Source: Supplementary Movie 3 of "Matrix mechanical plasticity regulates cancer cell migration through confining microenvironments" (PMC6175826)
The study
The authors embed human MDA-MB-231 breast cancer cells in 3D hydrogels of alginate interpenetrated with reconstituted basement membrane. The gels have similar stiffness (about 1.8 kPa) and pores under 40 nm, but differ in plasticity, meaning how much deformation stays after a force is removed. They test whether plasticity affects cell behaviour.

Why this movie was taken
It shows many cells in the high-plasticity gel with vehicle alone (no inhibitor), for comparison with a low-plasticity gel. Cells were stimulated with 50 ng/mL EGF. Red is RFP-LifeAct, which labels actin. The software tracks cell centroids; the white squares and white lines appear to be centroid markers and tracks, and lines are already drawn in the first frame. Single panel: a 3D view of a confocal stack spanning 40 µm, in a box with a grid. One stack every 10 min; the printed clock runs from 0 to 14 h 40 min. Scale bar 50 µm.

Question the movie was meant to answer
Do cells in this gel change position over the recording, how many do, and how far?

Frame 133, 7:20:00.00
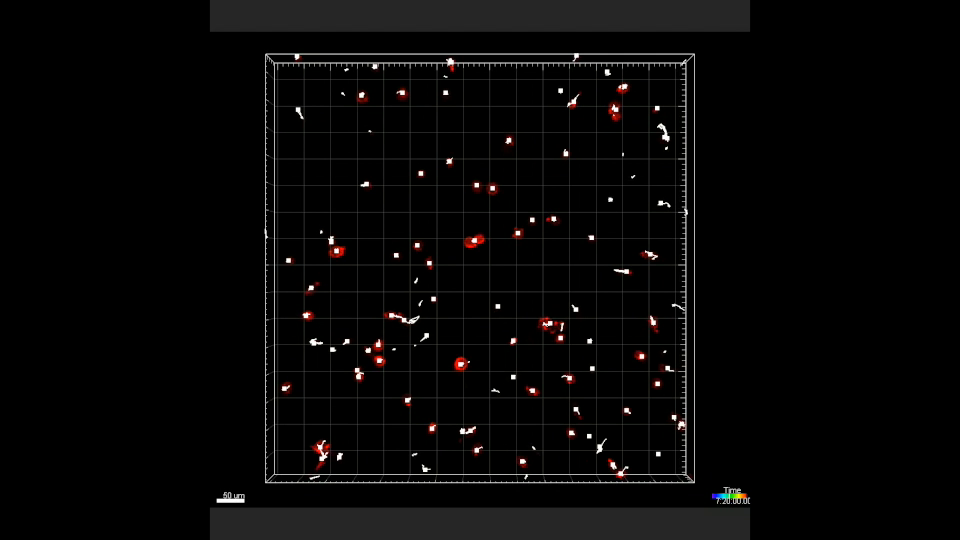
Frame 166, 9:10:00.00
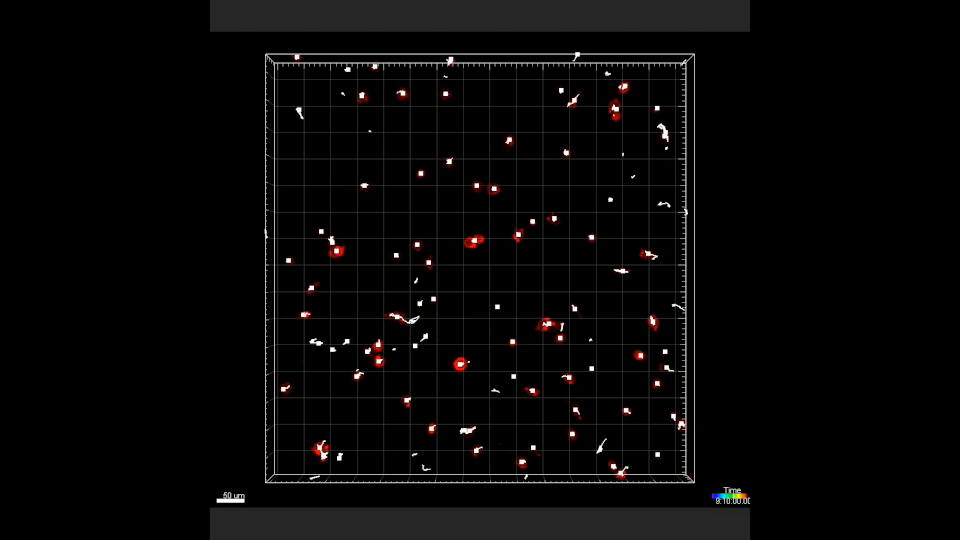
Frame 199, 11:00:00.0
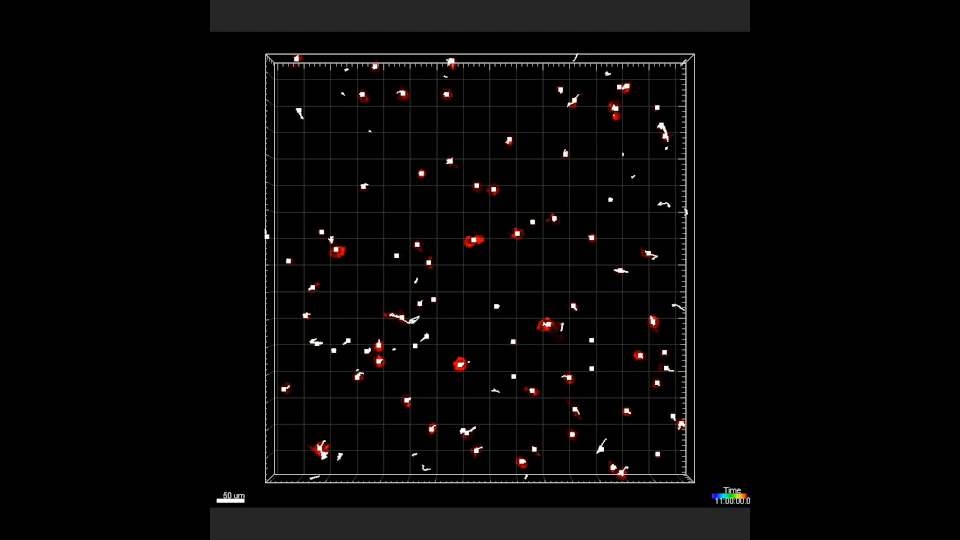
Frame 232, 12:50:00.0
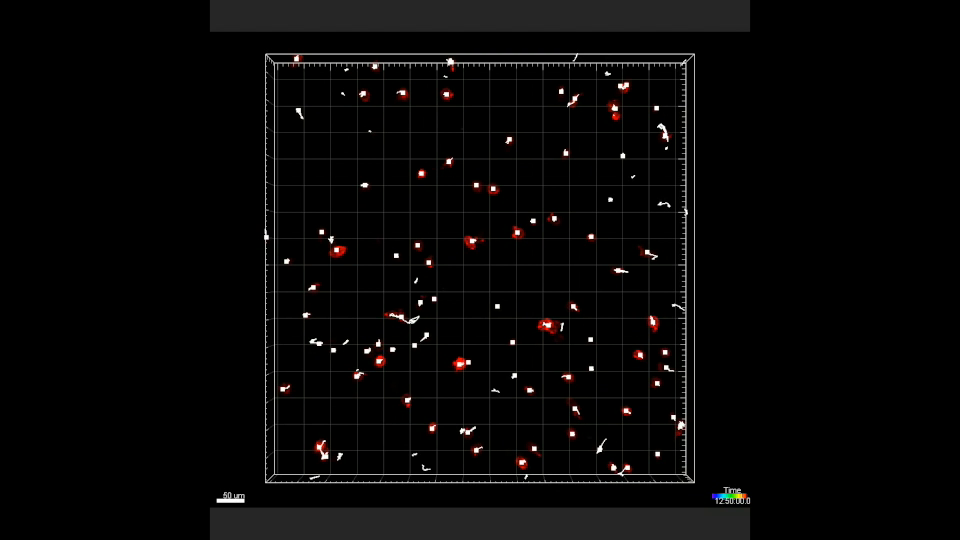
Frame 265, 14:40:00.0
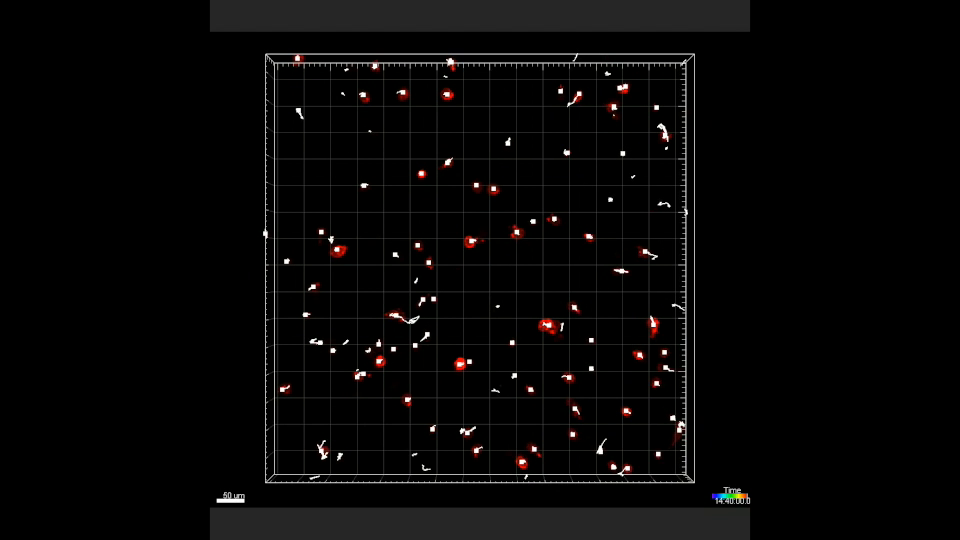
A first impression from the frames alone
Late LifeAct loss mostly strikes one member of a touching pair or group while its neighbour keeps its signal. Seen: between about 10:50 and 13:00 five compact bodies lose LifeAct, each mostly within one 10 min step and usually in place; a sixth fades at 14:10-14:30. All or nearly all sat against another body, and where a partner can be made out it usually stays LifeAct-positive. Established: abrupt loss of a soluble reporter is typical of membrane rupture, while bleaching is gradual and shared by neighbours. Inference: phototoxicity or EGF withdrawal should also hit isolated cells, so the pairing hints at contact-dependent death, engulfment, competition, or unequal fate of recent daughters sharing a confined cavity. Notes treat the losses but not their link to contact. Caution: bright bodies are often in groups, where loss is easier to notice, and an isolated upper-centre cell also seems to go dark by about 13:40.

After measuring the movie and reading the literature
Sudden cell signal losses, not clearly pair-linked
Eight of 43 bright cells in one gel movie lost most of their actin label late on, probably by dying, but three of the eight were isolated and the higher rate among crowded cells (5 of 16 against 3 of 27) could be chance.

No death marker, brightfield view or deeper stack is available, so death itself is inferred, and the contact claim failed the statistical tests that could be run.

What is seen: eight of 43 bright bodies lose most of their actin label after about 10 h. Four of the six bodies on the first list drop by about 70% in one 10 min step, a fifth fades over the last 30 min, and a dim residue stays in place. Total red does not fall, so shared bleaching is excluded. Rupture of dying cells is the natural reading.

The sixth body, at the lower border, behaves differently: it moves along its track and fades over about ten steps, then partly recovers. Its cause is open; a change of depth is possible.

The claim that loss strikes one member of a touching pair is weaker than it looks. Three of the eight are isolated. Two of the five pair members are separated from the neighbour by a gap where red falls to background. At 1.8 µm per pixel, and with markers over the cells, contact is not proven for the rest.

I scored crowding before the losses by red signal nearby. Five of 16 crowded bodies were later lost against three of 27 isolated ones, p=0.11. Brighter subsets give p=0.21 and 0.18. Dropping the two faintest isolated losses, a choice that favours the link, gives p=0.056. The direction favours crowding, and eight events cannot exclude a real effect. A spared neighbour is weak evidence, since rare independent deaths would usually leave one.

The other movies do not help the link. Two of three overview movies have one clear loss each, one crowded and one isolated; the third has none convincing. Pooled rates are 6 of 115 crowded and 4 of 104 isolated, p=0.44.

Transfer of label to the neighbour is not shown but not cleanly excluded: three of five neighbours rise by about two standard deviations and one falls by as much. No body is seen entering another.

The paper's text, Figs 2-5, Supplementary Figs 4 and 7 and the searched supplements concern shape, protrusion, migration and matrix displacement; none reports death or label loss. The nearest paper I opened finds correlated death times in sister leukaemia cells under drug. What remains new is a tendency in one movie that is not beyond chance.

Verdict: real late losses, probably ordinary deaths in starved and restimulated cells under long imaging; cause untested; no contact rule shown.

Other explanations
Contact-dependent death, competition or unequal sister fate: for, 31% v 11%; against, p=0.11 with thresholds chosen after viewing, 3 isolated losses, gaps in 2 of 5, no repeat in 3 movies; about 12%. Engulfment or entosis: for, three of five neighbours rise weakly (z about 2; lower-left 2,682 to 4,360, but its box already varied 1,325-3,490 and overlaps the moving group); against, residue stays in place, no body seen entering another, two pairs separated by a gap; about 3%. Exit from the 40 µm slab: possible for the border body and faint isolated ones; against for bright ones, one-step loss with residue; about 7%. Bleaching or display artefact: against, total red rises then holds; for, the upper-right neighbour also falls (z -2.2); about 3%. Phototoxicity, starvation or serum/EGF stress as the cause of death fits the best explanation and cannot be separated.

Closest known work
Nearest opened: PMC6303304 (passages): times to death of sister leukaemia cells are correlated (r=0.54) after vincristine, scored with propidium iodide. Same: time-lapse of death in neighbours confined together. Different: drug, cell type, known lineage, death marker; correlated death is not the reported one-sided loss. Left as new after that paper: only an unproven tendency in one movie for crowded cells to lose label. Abstracts only, not opened: PMC5682879 (death and lysis are separable steps in macrophage pyroptosis); PMC10907354 and PMC10190626 (entosis); PMC4686977 (illumination alters contractility).

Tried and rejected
Peak-spacing test: 3/13 near v 5/30 far, p=0.46; brightness-stratified permutation p 0.45-0.51. It misplaced merged peaks (upper-right, lower-left), so it was replaced by red area 8-16 px away with hand-set centres for lost bodies, which is not blind. Drop detector recovered 7 of 8 losses; upper centre was missed, its marker hides most of it. Other hits were retraction or motion; Movie 6 frame 272 hits are the movie going black. Border-body boxes in a check were misplaced and were redone over the whole region in a check, which showed a net fall I had first understated. An earlier statement that all neighbours stay flat was withdrawn after a check.

